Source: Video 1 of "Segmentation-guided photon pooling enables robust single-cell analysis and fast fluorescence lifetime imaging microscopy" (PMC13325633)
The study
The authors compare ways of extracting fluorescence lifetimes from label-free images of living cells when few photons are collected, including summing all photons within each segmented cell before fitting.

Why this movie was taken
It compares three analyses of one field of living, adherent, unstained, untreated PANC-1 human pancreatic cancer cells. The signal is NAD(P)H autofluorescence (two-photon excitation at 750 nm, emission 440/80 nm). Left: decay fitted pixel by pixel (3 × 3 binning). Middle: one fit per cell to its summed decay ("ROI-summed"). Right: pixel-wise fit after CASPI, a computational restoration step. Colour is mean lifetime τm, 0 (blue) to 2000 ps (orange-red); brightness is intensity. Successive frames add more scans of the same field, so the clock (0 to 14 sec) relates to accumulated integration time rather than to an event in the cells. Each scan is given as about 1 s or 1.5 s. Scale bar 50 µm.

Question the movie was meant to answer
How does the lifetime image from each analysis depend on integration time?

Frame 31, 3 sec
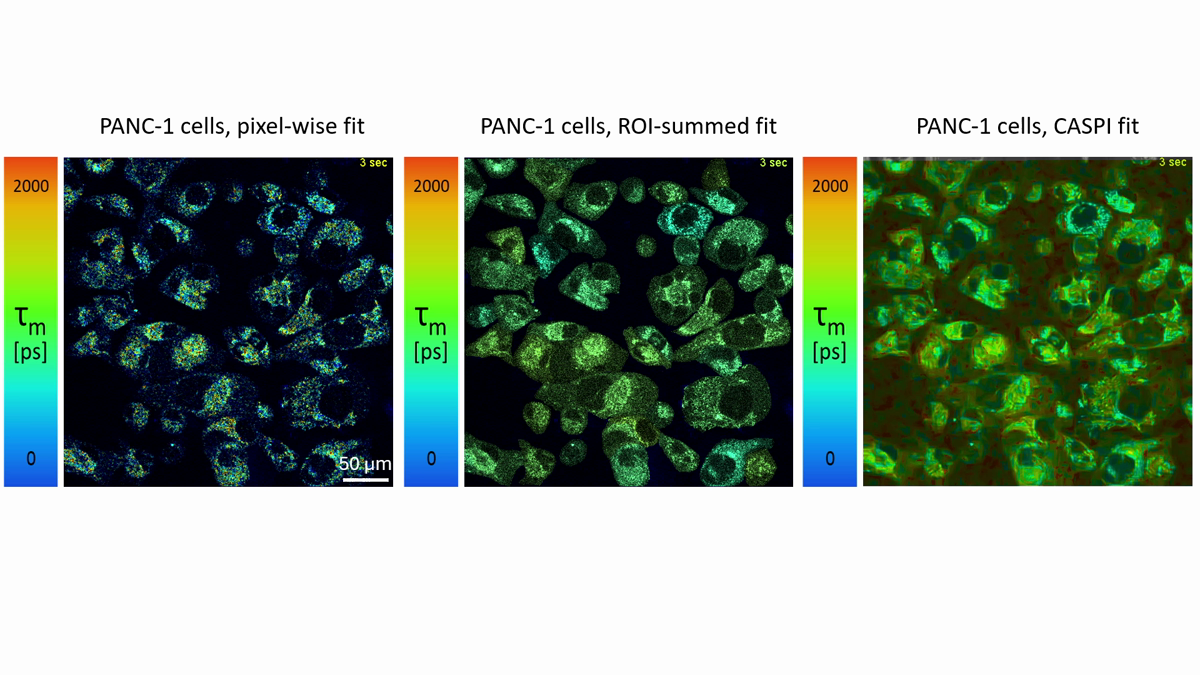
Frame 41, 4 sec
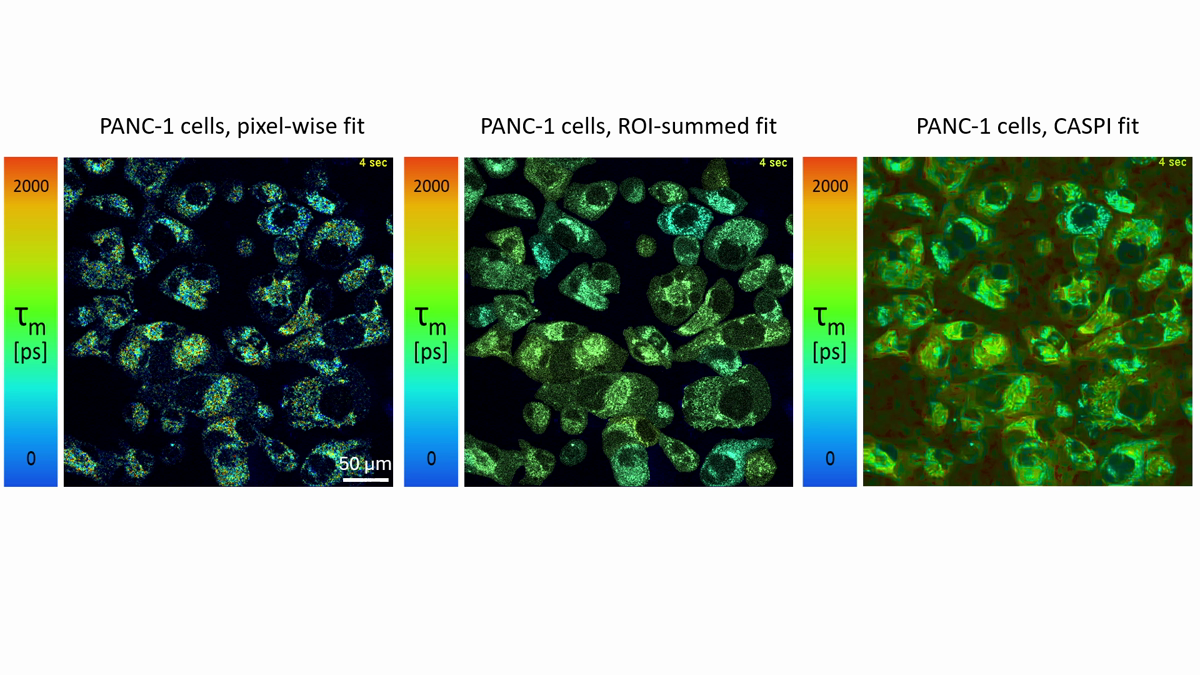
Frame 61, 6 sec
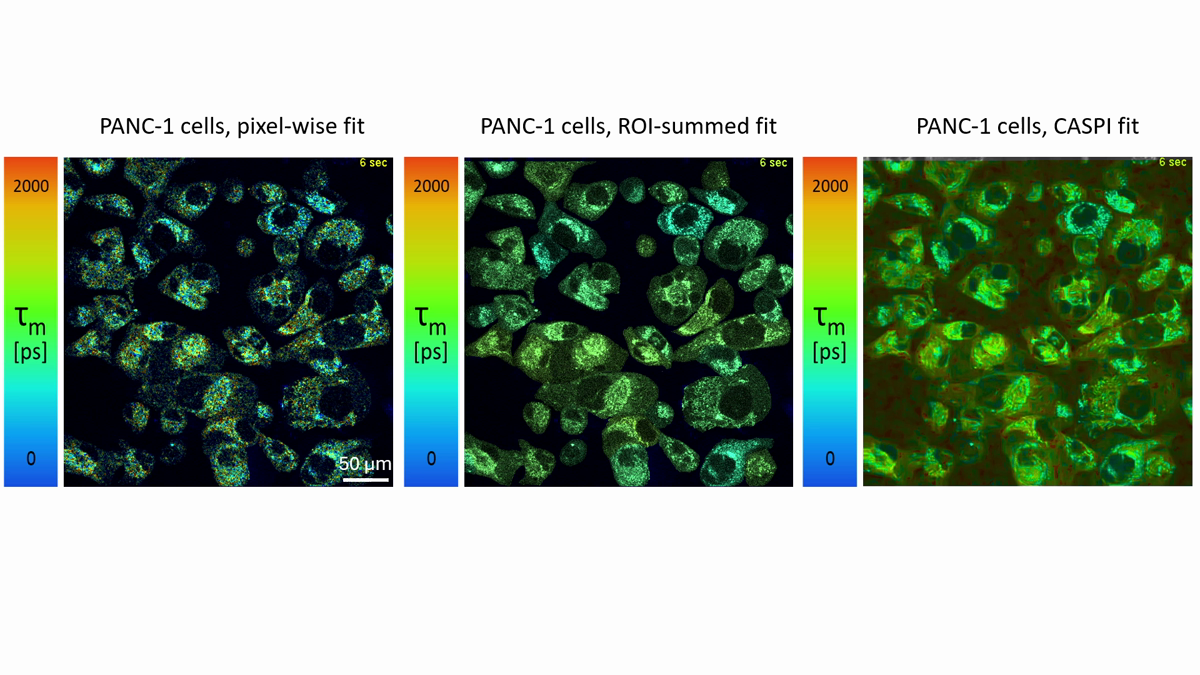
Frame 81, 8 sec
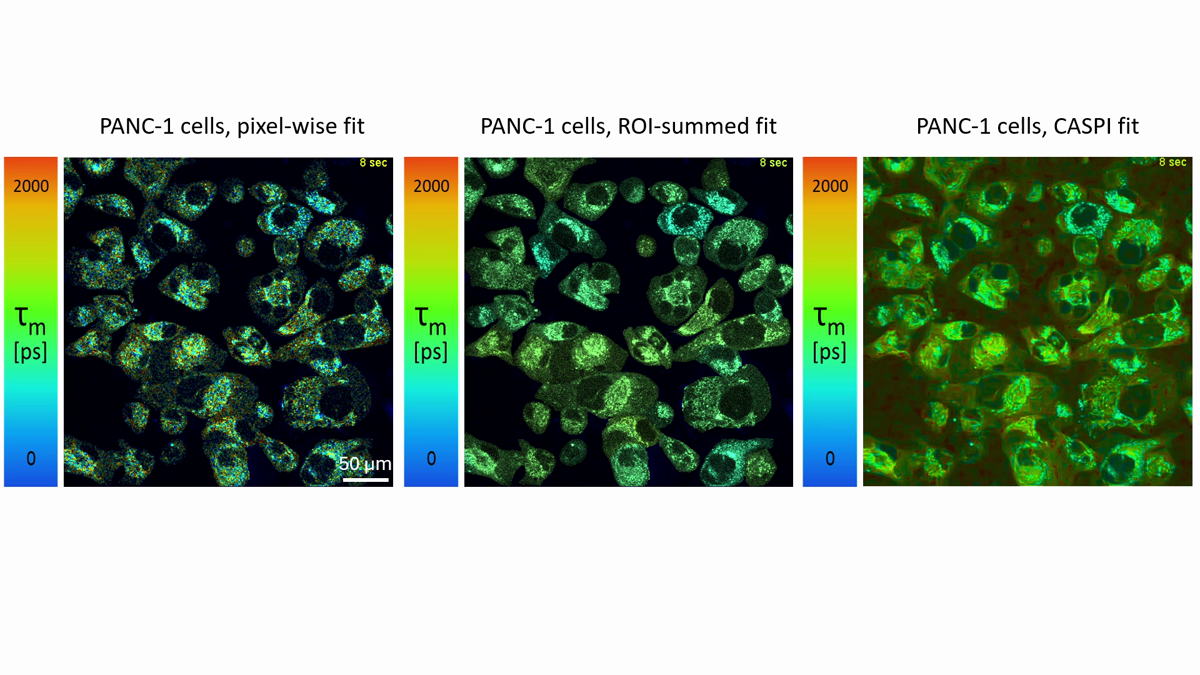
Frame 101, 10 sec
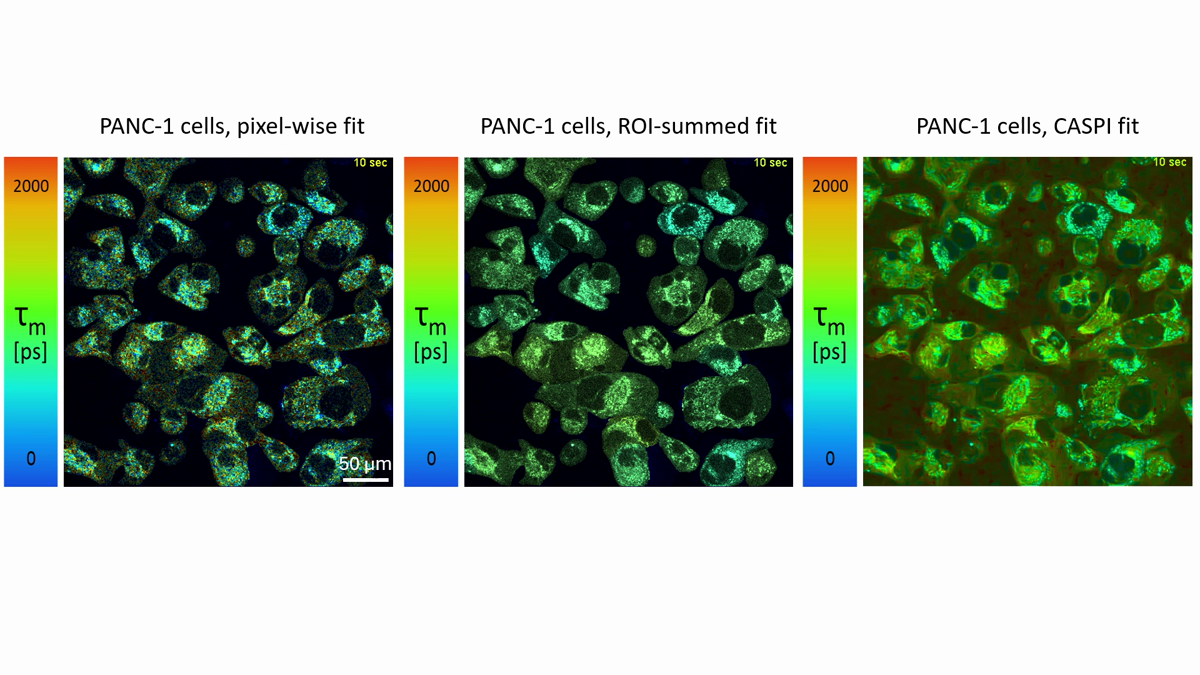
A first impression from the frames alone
Untreated neighbouring cells keep distinct NAD(P)H lifetimes that brightness alone does not explain. Seen: after about 3 sec the ring cell and its small bright neighbour stay short and the central bright pair stays longer, in all three analyses. Whole-cell values span about 0.7-1.05 ns. All of these cells are bright, so photon shortage is a poor explanation. Known: mean lifetime depends on the free-to-bound balance and on which enzymes bind NAD(P)H. Inference: the cells may differ in cell-cycle stage, enzyme content or NADPH use. Direct neighbours differ, which argues against one broad nutrient gradient. The analyses share photons and scans accumulate, so this is one observation and not three repeats.

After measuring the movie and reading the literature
Untreated cancer cells keep different NAD(P)H lifetimes
In one field of untreated pancreatic cancer cells, 38 of 43 touching pairs of segmented regions kept the same order of NAD(P)H fluorescence lifetime between two halves of a recording of about 15 to 22 seconds, and brightness explained only about a tenth of the spread, but the source figure already displays this spread, its cause is untested and similar spreads are known in other cell lines.

The cells do differ. In the ROI-summed panel each segmented region carries one colour, so masks and lifetimes can be read back. Forty regions in one field span about 700-1060 ps in my decoding, the ring cell (696) and its small bright neighbour (715) at the short end and the central pair (1043) near the long end. Fig. 3c puts the population higher, near 770-1090 ps, so ranks and differences deserve more trust than absolute values. Two details narrow the original claim: the ring cell and that neighbour are alike, the ring contrasting with other touching cells (838 and 871), and the central 'pair' is one mask, hence one fit.

Accumulated frames are not repeats, as the first reader warned. Raw scans were unavailable, so I differenced cumulative fits to approximate separate blocks. Ranks from scans 1-7 and 8-15 agree (38 regions, Spearman 0.81; thirds, ICC 0.76). Without extremes the agreement falls to 0.58; five smaller blocks agree at 0.45-0.78, and some regions shift by up to 145 ps. The pixel-wise panel reaches the final ranking only after about 8-11 steps, later than the 3 sec claimed.

Brightness has a weak negative relation with lifetime and explains about a tenth of the variance; position explains nothing detectable. Ring cell and central pair stay apart in every brightness bin of both unsegmented panels. Touching regions differ about as much as random pairs, and 38 of 43 touching pairs keep their sign between halves. A broad gradient is a poor explanation for this field.

The cause is untested. Mean lifetime mixes free and bound cofactor, NADH and NADPH, and several binding configurations that follow redox state (PMC12519055). Dim and bright pixels in the same region agree only weakly, so the share of mitochondria-rich cytoplasm in the optical section may contribute. Cell-cycle stage, enzyme content and NADPH use are guesses.

Control neutrophils show a lifetime pattern that persists across separate scans; cardiomyocyte order did not hold, in a weak test. Neither is PANC-1.

The paper displays this spread without discussing it: Fig. 3 shows the same cells to 120 s and plots distributions, and Fig. 6 does so for 2701 HeLa cells. Nearest published result is the spread in untreated colorectal monolayers (PMC11357354); neighbour statistics exist for FaDu tumours and organoids (PMC6839277). What remains new is small: rank repeatability over seconds and a touching-pair comparison in one field. The observation is sound, familiar in kind, and undetermined in cause.

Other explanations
These are not mutually exclusive.
1. Photon shortage or fit noise: about 5% for the extremes. For: within-block SD 50 ps, five-block correlations as low as 0.45, middle-ranked regions less stable. Against: ICC 0.76; ring cell and central pair about 350 ps apart.
2. Brightness, pile-up or background: about 10% as main cause. For: significant weak negative trend, and CASPI dim pixels read longer, 1159 ps dim to 949 bright. Against: R2 0.11; separation in 4 of 4 bins; the central pair is both bright and long. Display brightness is not a calibrated photon count, so pile-up was not tested directly.
3. Field position or broad gradient: under 5%. Quadratic p=0.75, Moran's I 0.06, p=0.23. The dish was not moved or rotated, and 38 regions give little power for weak trends.
4. Compartment mixture (mitochondria, nucleus, focal slice): about 30% that it contributes materially, compatible with the best explanation. Bright-area fraction rho -0.31, p=0.05; texture rho -0.19, p=0.23.
5. Segmentation or decoding error shared across steps: affects some values; the central pair shares one mask. Unlikely to make the extremes, which also appear in unsegmented panels.
6. Damaged or dying cells, or another fluorophore: not tested; cannot be excluded for individual cells.

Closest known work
Nearest: PMC11357354 (opened): NAD(P)H FLIM at 750 nm of untreated monolayers of four colorectal cancer lines, single-cell spread quantified by dispersion and bimodality; lifetimes 0.57-0.95 ns, CaCo2 0.95±0.10. Same kind and size of spread. It calls the lines' metabolism uniform by the a1 bimodality index, although the lifetime index was high in three of four. Left as new here: only rank repeatability over seconds and the comparison of touching regions, in one PANC-1 field.
PMC6839277 (opened): spatial statistics, neighbours and Moran's I of NAD(P)H lifetime in FaDu xenografts and organoids; same neighbour question, in 3D and with treatment.
PMC10284079 (opened): PANC-1 NAD(P)H lifetime before and after cyanide; passages read give treatment effects, not spread between untreated neighbours.
PMC12519055 (opened): NAD(P)H decay depends on redox state and binding configuration, so mean lifetime has several possible causes.
PMC13752439 (opened): whole-cell binning; no hit in the text for PANC or heterogeneity.
PMC12604823 (opened): consensus guidelines; says the methods give heterogeneity information.
PMC10715269 (abstract only): predicts metabolic pathway use of single MCF7 and HepG2 cells.
PMC4874911 (not in the open collection): pancreatic cancer organoids; title seen in the references of a check.

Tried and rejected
Counting the three panels or successive frames as repeats: rejected, they share photons; differenced blocks used. A field gradient: not found. Brightness as sole cause: rejected by regression and matched-brightness bins. Central pair as two agreeing cells in the ROI panel: rejected, one mask. The 34-of-34 sign count as headline: rejected, selected on pooled values; 38 of 43 used. Exact lifetimes from colour: rejected, decoded values lie below Fig. 3c. Long-lag persistence in control neutrophils: rejected, near-identity at 60 s indicates a looped sequence. Cell-cycle literature: three searches listed no direct test.

